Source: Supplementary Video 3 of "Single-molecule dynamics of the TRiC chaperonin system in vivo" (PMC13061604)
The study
The authors use single-particle tracking in living human U-2 OS cells to follow how the chaperonin TRiC and its co-chaperone prefoldin behave in relation to proteins during and after their synthesis. Actin, a protein that depends on TRiC to fold, is the main test case.

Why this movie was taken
It belongs to the part on actin chains still being made on ribosomes. To avoid tagging the actin chain itself, its mRNA is labelled. Magenta: TRiC with a HaloTag on subunit CCT4, sparsely labelled with dye JF646 (about 3% of molecules). Green: β-actin mRNA carrying 24 MS2 stem-loops, bound by GFP-tagged MS2 coat protein; unbound coat protein is directed to the nucleus. One merged panel, both colours recorded simultaneously in TIRF (a layer less than 500 nm deep), 50 ms exposures. The printed clock runs from 00:00 to 00:05 S, read here as seconds. Scale bar 5 µm. No drug is mentioned in the caption; the actin construct is presumably full length.

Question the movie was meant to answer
How do TRiC and actin mRNA spots move relative to each other, and do any coincide or travel together, and for how long?

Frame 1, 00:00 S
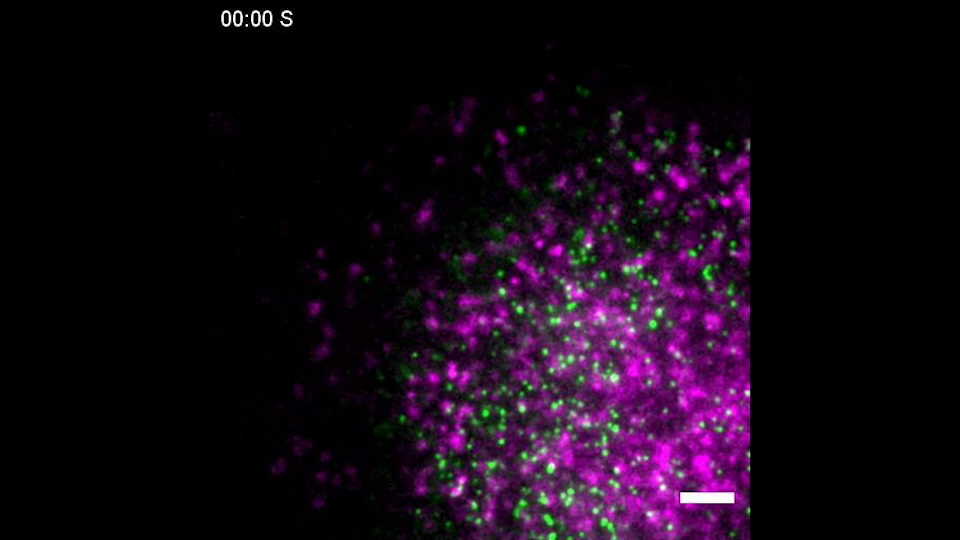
TRiC is a roughly 1-MDa, double-ringed chaperonin that encloses unfolded proteins and uses ATP to close its chamber around them. Actin needs it to reach the native state, and other work shows that TRiC can engage chains while they are still on the ribosome; in intact human cells, cryo-electron tomography found it only slightly enriched at the ribosome's exit-tunnel side (PMC11754096). An mRNA carrying several ribosomes could therefore bring several chains within reach of TRiC. Here the β-actin mRNA, marked by MS2 coat protein, stands in for the synthesis site, and the experiment asks whether labelled TRiC stays with it or merely passes.

At the start, the cell body holds many compact mRNA spots, probably individual messages or small groups, while few reach the thin cell margin. TRiC extends further into that margin as sparse, faint spots. TRiC signals are broader than the messages, about 0.8 µm against 0.5 µm wide, as expected if many complexes diffuse appreciably within a 50 ms exposure, and toward the cell interior they merge into a haze.

Some mRNAs already overlap TRiC, but in this crowded region chance overlap is likely, and video compression gives bright messages a false TRiC-like core, so only a broad TRiC signal extending around the message counts as overlap. Shared movement over successive frames would be the stronger support for binding. Because about 97% of TRiC is dark, an mRNA without TRiC signal may still be engaged. Translation itself is not reported.

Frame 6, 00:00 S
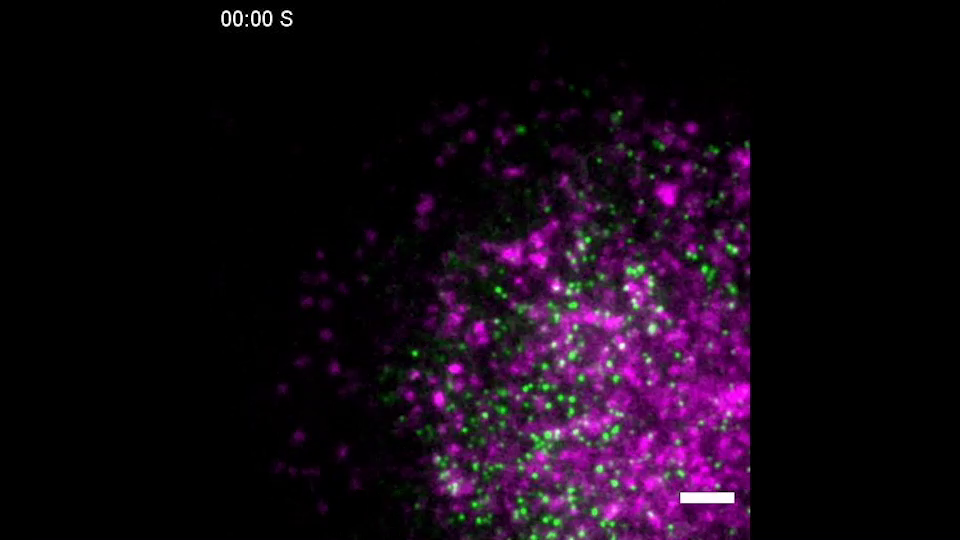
TRiC is exploring the cytoplasm much faster than many of the mRNAs move, so most meetings at this stage look like brief encounters. Over a few exposures, probably about 0.2 s, many messages keep their place: one isolated mRNA near the upper cell margin barely shifts, and several bright ones in the cell body move only a few tenths of a micrometre. Such mRNAs are probably slowed by their bulk, bound ribosomes or cytoskeletal contacts, which this movie cannot separate. TRiC signals in the margin and interior mostly rearrange from one exposure to the next, although one patch near the margin stays close to its starting place, possibly a confined complex or several neighbours.

One nearly stationary mRNA in the cell body overlaps TRiC for the first few exposures, then largely loses that signal; another gains TRiC signal only at the end. Short binding could explain both, but so could chance crossings in the dense TRiC haze. No joint travel is clear yet.

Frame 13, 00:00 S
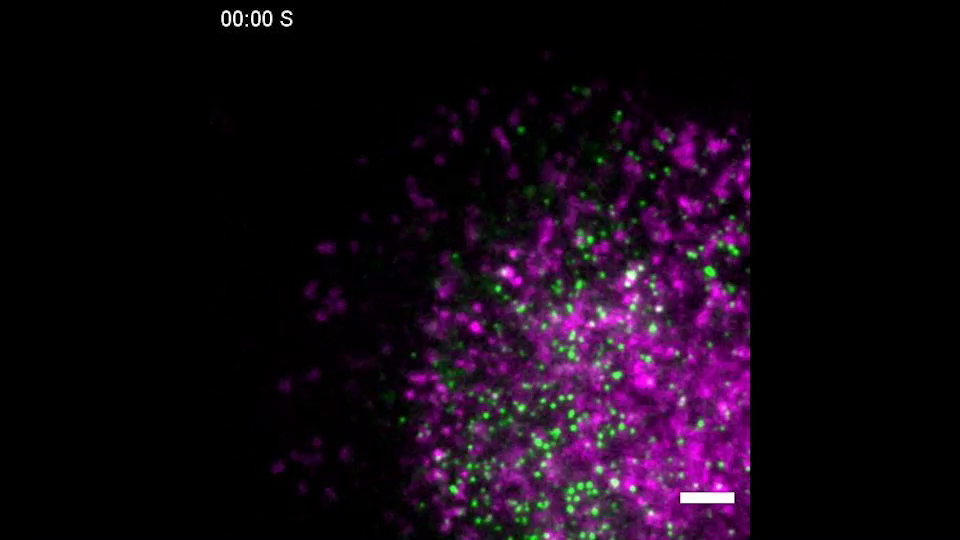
A few TRiC signals now stay at actin mRNAs for longer than one exposure, making them better candidates for binding than the earlier encounters. A tight mRNA cluster in the upper cell body begins with TRiC signal mainly beside it, gains strong overlap partway through, and keeps it to the end while hardly moving. Some exposures look repeated, which makes the dwell uncertain, but it probably lasts a few tenths of a second at most. TRiC held by nascent actin on these messages could explain this. So could a complex confined nearby, or successive complexes passing through, especially as several mRNAs crowd together here.

Elsewhere TRiC keeps exploring: a bright patch near the upper right margin lasts one further exposure and then disperses, and most marginal spots rearrange. Isolated messages, including the one near the upper margin, stay almost fixed without obvious TRiC, though dark complexes may occupy them. The candidate cluster is nearly immobile, so shared travel remains untested.

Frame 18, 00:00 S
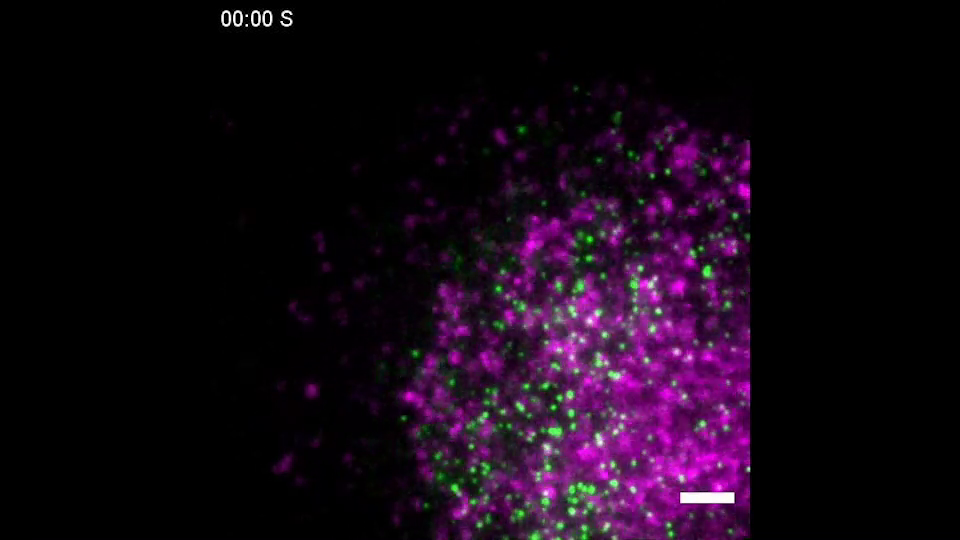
TRiC leaves the clustered mRNAs that looked like the best binding candidate, while the messages themselves stay put. The strong overlap in the upper cell body fades within about one exposure, after roughly 0.2 s in all; TRiC signal then appears over neighbouring mRNAs just beside it and later weakens there too. That sequence fits short visits by one or several complexes, and it weakens the case for a stable hold on this cluster, although dye blinking or bleaching could also end a signal.

A better candidate is a single mRNA just below that cluster. It starts the interval with strong TRiC signal, keeps a weaker one through most of it and has lost it by the end. TRiC had already overlapped this message through nearly all the earlier exposures, so the contact probably lasted at least 0.5 s, well beyond a chance crossing by one freely diffusing complex. A nascent actin chain could hold TRiC there, and so could a TRiC patch confined at the same place; the message barely moves, so joint travel is still untested.

Most other mRNAs in the cell body shift only slightly, whereas marginal TRiC largely rearranges, consistent with continued rapid searching.

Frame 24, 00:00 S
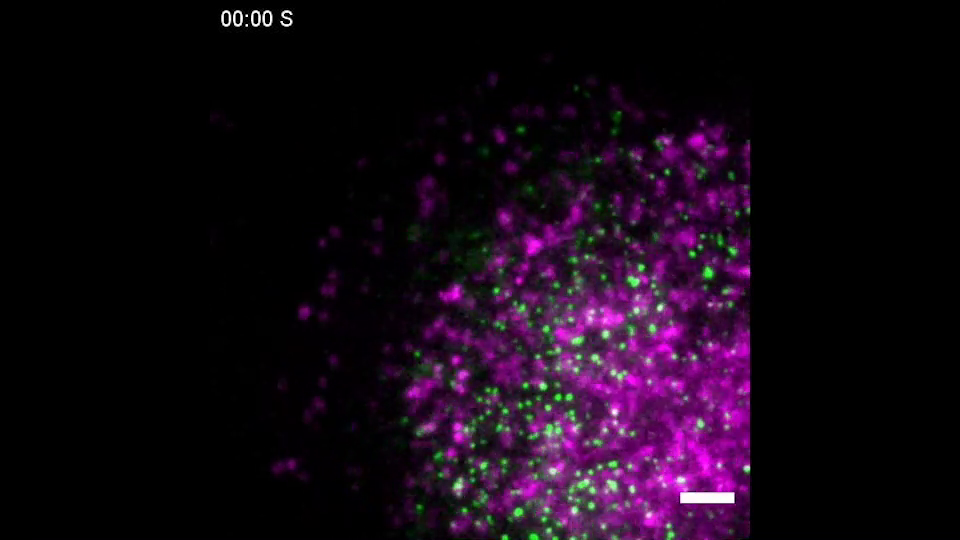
TRiC can linger where no labelled actin mRNA is present, so staying put does not by itself show that TRiC is reading an actin chain. One bright TRiC patch at the upper edge of the cell body keeps its place throughout this interval without an obvious mRNA partner, and a small TRiC group at the lower left margin also persists. This qualifies the earlier picture of nearly all marginal TRiC rearranging. These complexes may be held by other nascent proteins, unlabelled endogenous messages or cytoskeleton, or several may share a confined space.

Most other TRiC keeps redistributing, gathering midway through the interval into a denser zone in the central cell body, where chance overlap rises. One nearly fixed mRNA just right of this zone gains TRiC signal and retains some to the end, for roughly 0.15 s allowing for a repeated exposure. Brief engagement is possible, but joint travel remains unseen. The tight mRNA cluster in the upper cell body ends with little TRiC.

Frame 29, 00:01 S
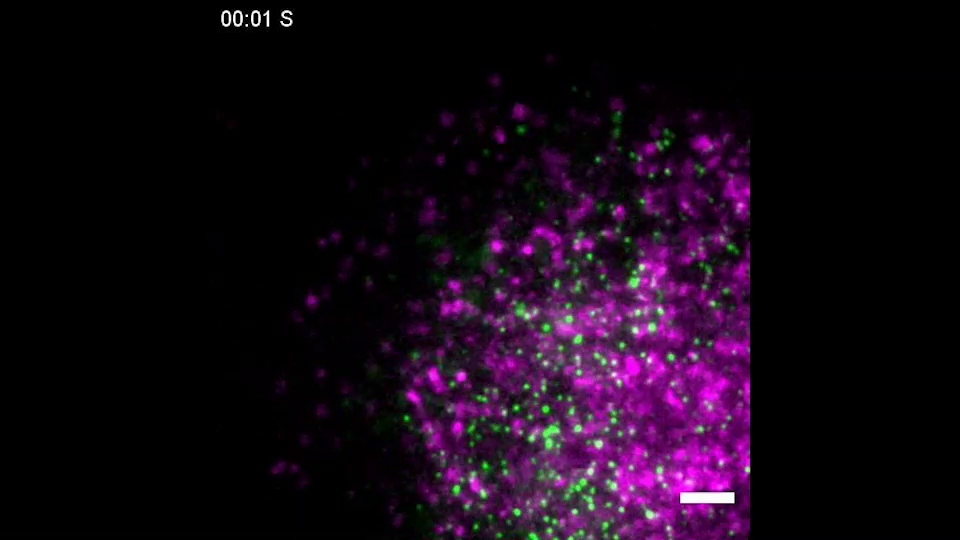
TRiC makes another round of short visits to actin mRNAs, and this time several nearly fixed messages can be compared. A tight mRNA group in the lower central cell body gains strong TRiC overlap for about two exposures, then largely loses it while the messages stay put. The upper mRNA cluster, nearly free of TRiC before, briefly regains signal late in the interval. Repeated arrivals and losses fit brief sampling of nascent chains by different complexes, but chance crossings or dye blinking could look the same.

One nearly fixed mRNA at the right of the central dense zone keeps some TRiC signal throughout, roughly 0.2 s, making it a stronger candidate for retention. Two overlapping mRNAs within that zone dim together with their TRiC signal; they may have left the thin illuminated layer, but no shared path is visible.

The small TRiC group at the lower left margin still persists without obvious mRNA, again pointing to other partners or confinement.

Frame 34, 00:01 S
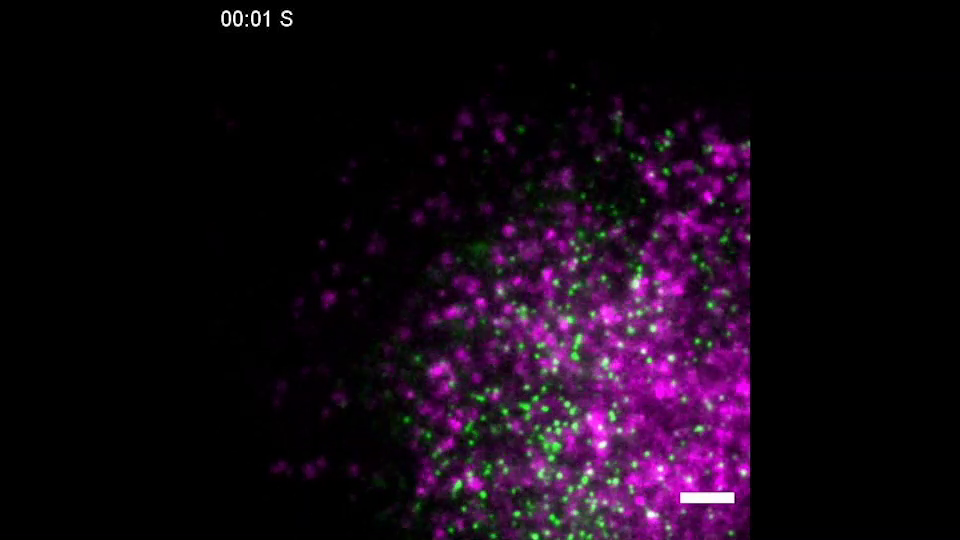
TRiC visits actin messages again, and one message now shows overlap that outlasts a passing encounter. An almost fixed mRNA just right of the tight lower central group keeps TRiC signal throughout, roughly 0.2 s allowing for a repeated exposure. Retention by a nascent actin chain is plausible, but the signal strengthens, weakens and strengthens again, and more TRiC gathers beside the message late on, so successive complexes could replace one another.

Other contacts are shorter. TRiC concentrates over mRNA in the central cell body midway and then disperses; a message just below gains strong overlap for about one exposure and loses it while staying nearby. The upper mRNA cluster regains TRiC in the last two exposures, again without moving.

The lower central messages loosen into separate spots with little TRiC, probably small independent movements. The lower left marginal TRiC persists and gains neighbours without clear mRNA. No joint travel is evident.

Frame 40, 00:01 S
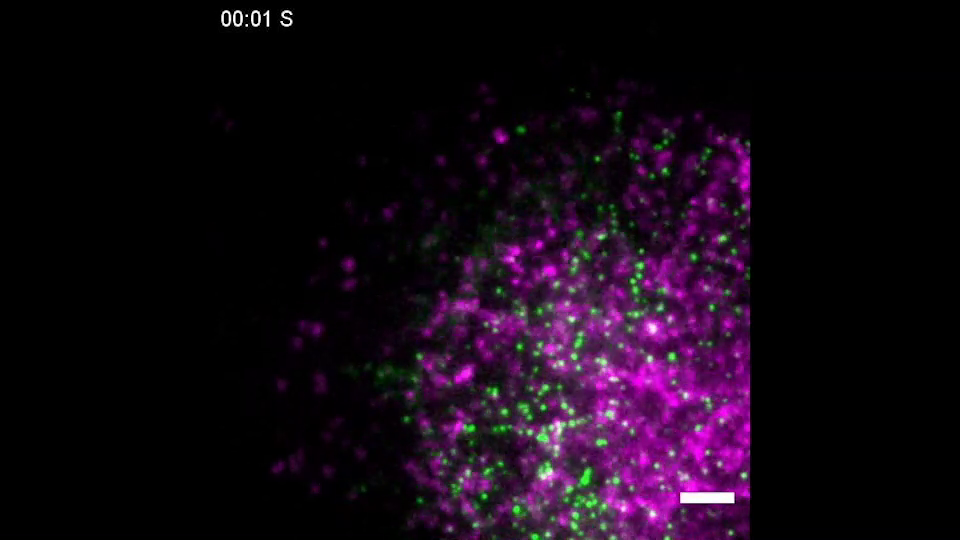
TRiC releases the message that had looked like its best hold, then reaches other actin mRNAs nearby. The message just right of the lower central group starts with strong TRiC overlap but loses most of it within about two exposures, while mRNA spots remain there. That argues for a visit of a few tenths of a second rather than stable capture, unless the dye blinked or bleached.

TRiC then gathers over the lower central group itself, peaks late and partly remains at the end, about 0.15-0.2 s allowing for a repeated exposure. Several mRNAs crowd there, so this may combine several complexes. A cleaner case is a single, nearly fixed message right of the central cell body, which gains compact, bright TRiC signal in the last two exposures, as binding to nascent actin would produce.

The upper mRNA cluster loses its TRiC and opens into a short row, perhaps along a cytoskeletal filament. At the lower left margin most TRiC spots gather briefly and then scatter, but one keeps its place, so mobile complexes are passing a site where TRiC, or stray dye, is anchored. Joint travel is still not seen.

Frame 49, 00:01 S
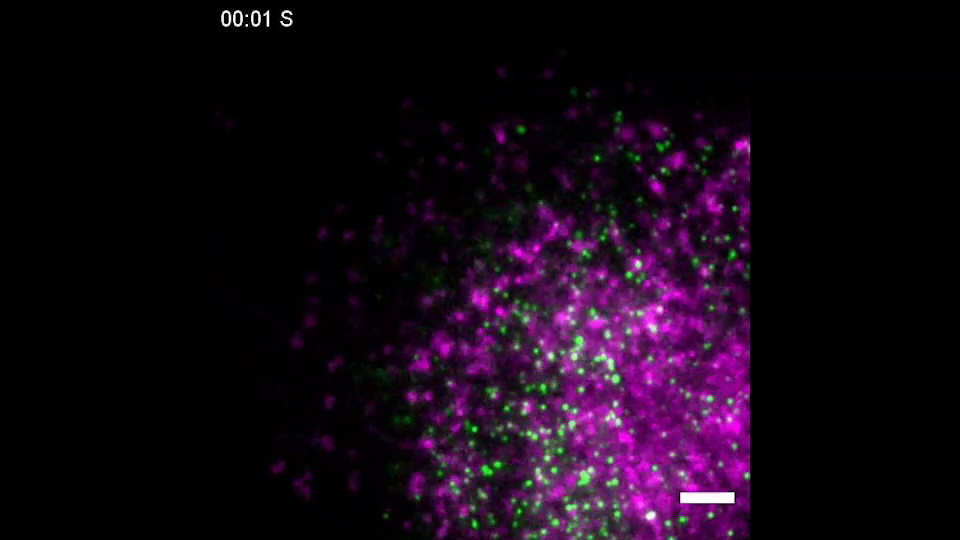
TRiC shows its longest residence at an actin message so far. A nearly fixed mRNA near the lower right of the visible cell body keeps TRiC signal throughout this interval, rising midway and falling back by the end, and a TRiC patch has been at or beside this message in nearly every exposure since the recording began, about 1.9 s. A nascent actin chain, or several on one polysome, could retain TRiC there. However, the patch sits a few tenths of a micrometre to one side of the message, and both are immobile, so TRiC confined at a neighbouring structure would look the same; quick replacement by other complexes is also possible.

Other contacts end sooner. The message right of the central cell body, the clean candidate before, loses most of its TRiC within about two exposures while mRNA signal remains. TRiC also leaves the lower central group, overlaps messages just to its right, then disperses; the upper cluster regains TRiC as its row breaks up.

Near the upper margin, a TRiC spot lingers about 2 µm from an isolated, fixed mRNA without meeting it, so something other than that message must confine or replenish it. With the best candidate immobile, joint travel remains untested.

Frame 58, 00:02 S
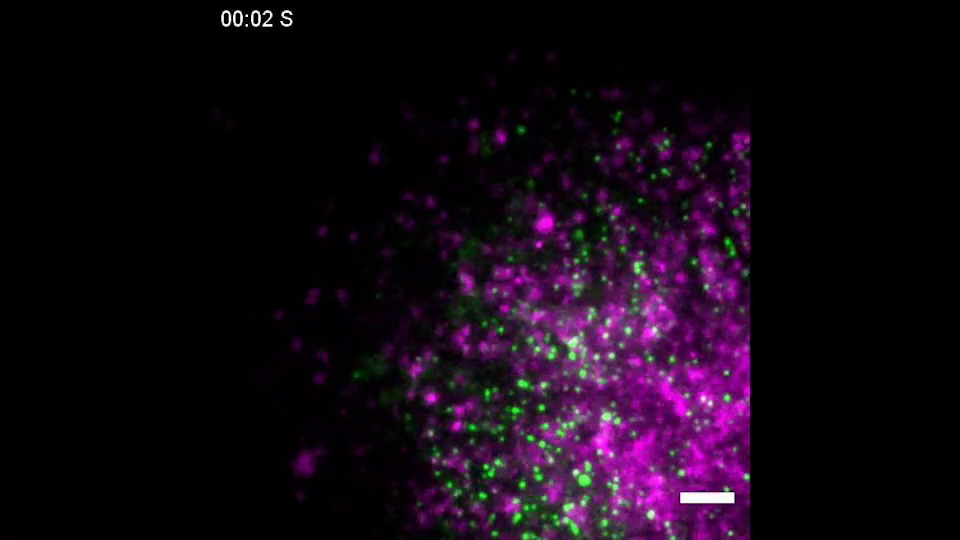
TRiC ends its longest residence at an actin message. At the nearly fixed mRNA near the lower right of the visible cell body, TRiC signal is strong at first, weakens from about one-third of the way through and is largely gone late in the interval, while the message stays in place. Added to the earlier exposures, TRiC had been at or beside this message for about 2.1 s. Release from a nascent chain, the end of a run of successive complexes, or the break-up of a confined TRiC patch next to the message would look alike, and dye loss could have cut it short.

A tight mRNA trio in the mid cell body looks similar, but its TRiC signal only flickers weakly over the surrounding haze, so no real contact can be claimed there. The central mRNA cluster gains TRiC overlap only at the end, too late to judge.

Without obvious mRNA, the TRiC spot beside the isolated upper marginal message persists throughout. At the lower left margin, a bright TRiC patch gathers at the end close to the spot that keeps its place there. A very bright TRiC spot at the upper cell-body edge appears only at the end; several complexes may have converged. Joint travel is still not seen.

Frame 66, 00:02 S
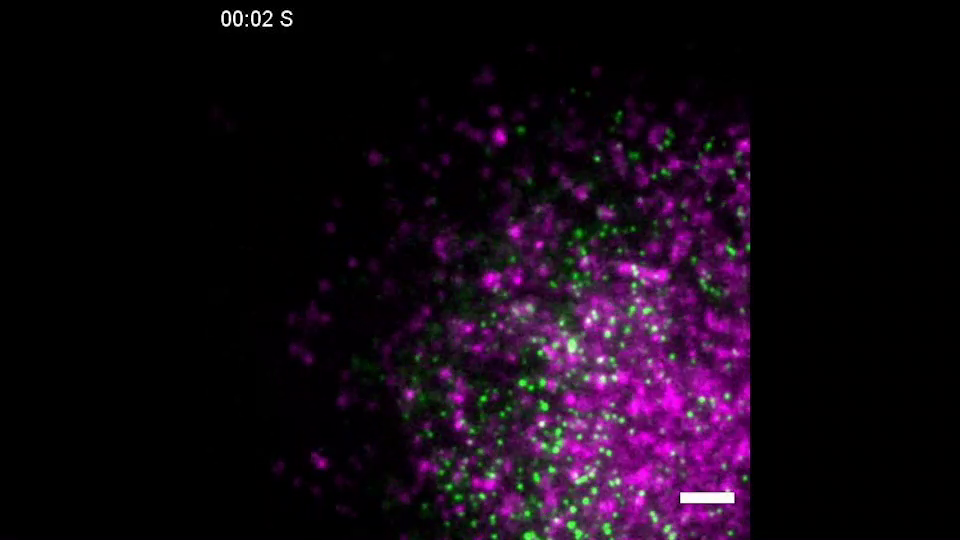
TRiC engages an actin message in the upper cell body long enough to make it the best candidate of this interval, then leaves it. The overlap builds over the first exposures, is intense midway and disappears at the next exposure, about 0.2 s in all, while the mRNA stays; TRiC then spreads into a band around it. Nascent actin could hold one TRiC or draw in successive complexes.

The central mRNA cluster gains a shorter overlap. Its messages draw into a compact, bright group, but TRiC clearly exceeds the surrounding haze for only about three exposures around mid-interval, 0.1-0.15 s, and is weak by the end. An mRNA pair lower in the cell body also brightens with TRiC for about one exposure, losing it before the pair itself dims.

The very bright TRiC spot at the upper cell-body edge vanishes almost at once, so it was a fleeting convergence or a passing aggregate. A small compact spot just below it stays fixed throughout without mRNA, as does TRiC beside the isolated upper marginal message, consistent with binding to other partners. Joint travel is still not seen.

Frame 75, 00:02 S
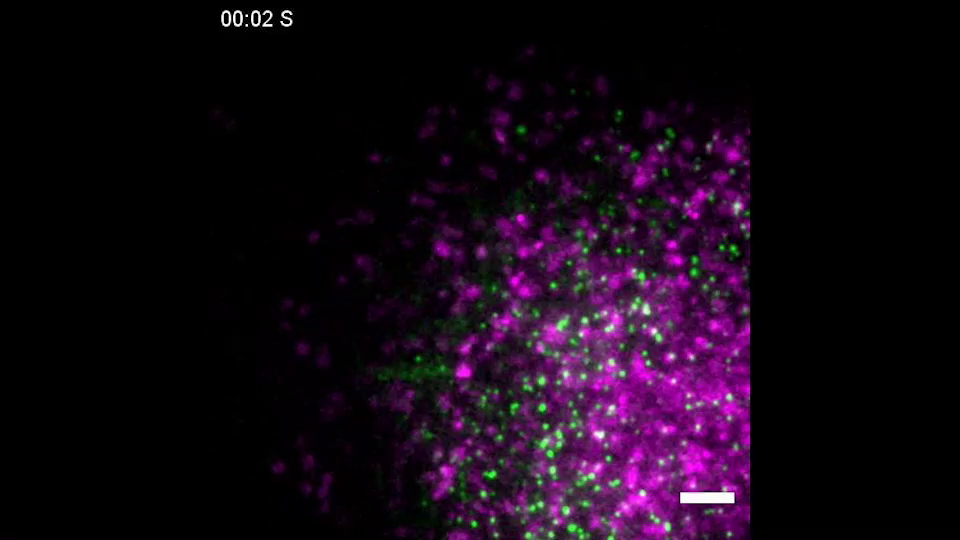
TRiC visits a nearly fixed actin message low in the cell body twice. It overlaps the message for about one exposure early on, is gone for the next two, then returns and strengthens over the last three exposures, 0.1-0.15 s so far, finishing very bright. Recapture by nascent actin would produce this, and so would a second complex arriving by chance. A message just above it keeps TRiC for slightly longer, probably 0.2-0.25 s, with a strong peak late before losing it at the end.

The compact central mRNA group loosens into separate spots, with TRiC flickering among them. This suggests that its messages were close together without being tightly bound to one another.

Beside the isolated upper marginal message, TRiC stays in place but dims. At the lower left margin, the bright patch scatters quickly while the spot beside it keeps its position, so a lasting anchor and a passing crowd of TRiC occur side by side.

At the left edge of the cell body, coat-protein signal forms a faint streak ending near bright TRiC in the last exposures. It may reflect blurred mRNAs or free coat protein along a cell-surface feature; so short a view cannot show transport. Joint travel remains unseen.

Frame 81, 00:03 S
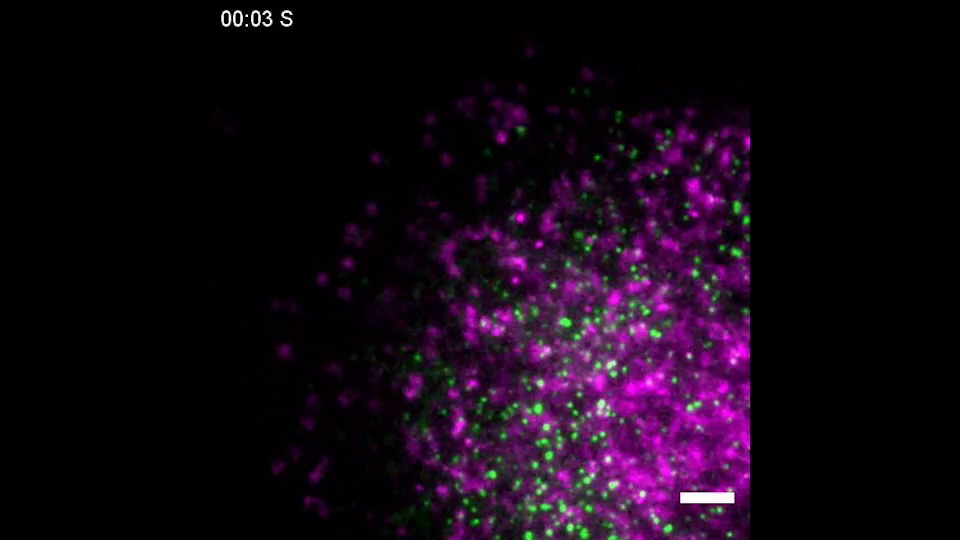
TRiC lets go of the low cell-body mRNA that had just looked like a good hold: its signal is gone by the next exposure, while the message stays put. This again favours brief engagement, with dye loss still possible.

A stronger candidate is a nearly fixed mRNA at the left side of the central cell body. TRiC overlaps it through the middle of the interval, roughly 0.15-0.2 s allowing for a repeated exposure. The mRNA signal dims towards the end while TRiC broadens there, so retention by nascent actin and local crowding both remain possible.

Without clear mRNA, the bright TRiC spot near the coat-protein streak dims for an exposure, brightens again at nearly the same place, then fades. Blinking or repeated capture at one site would fit. The streak also fades and faintly returns, offering no evidence of transport. Compact TRiC at the upper cell-body edge stays fixed, and TRiC beside the isolated upper marginal message brightens modestly, partly reversing its earlier weakening. Joint travel remains unseen.

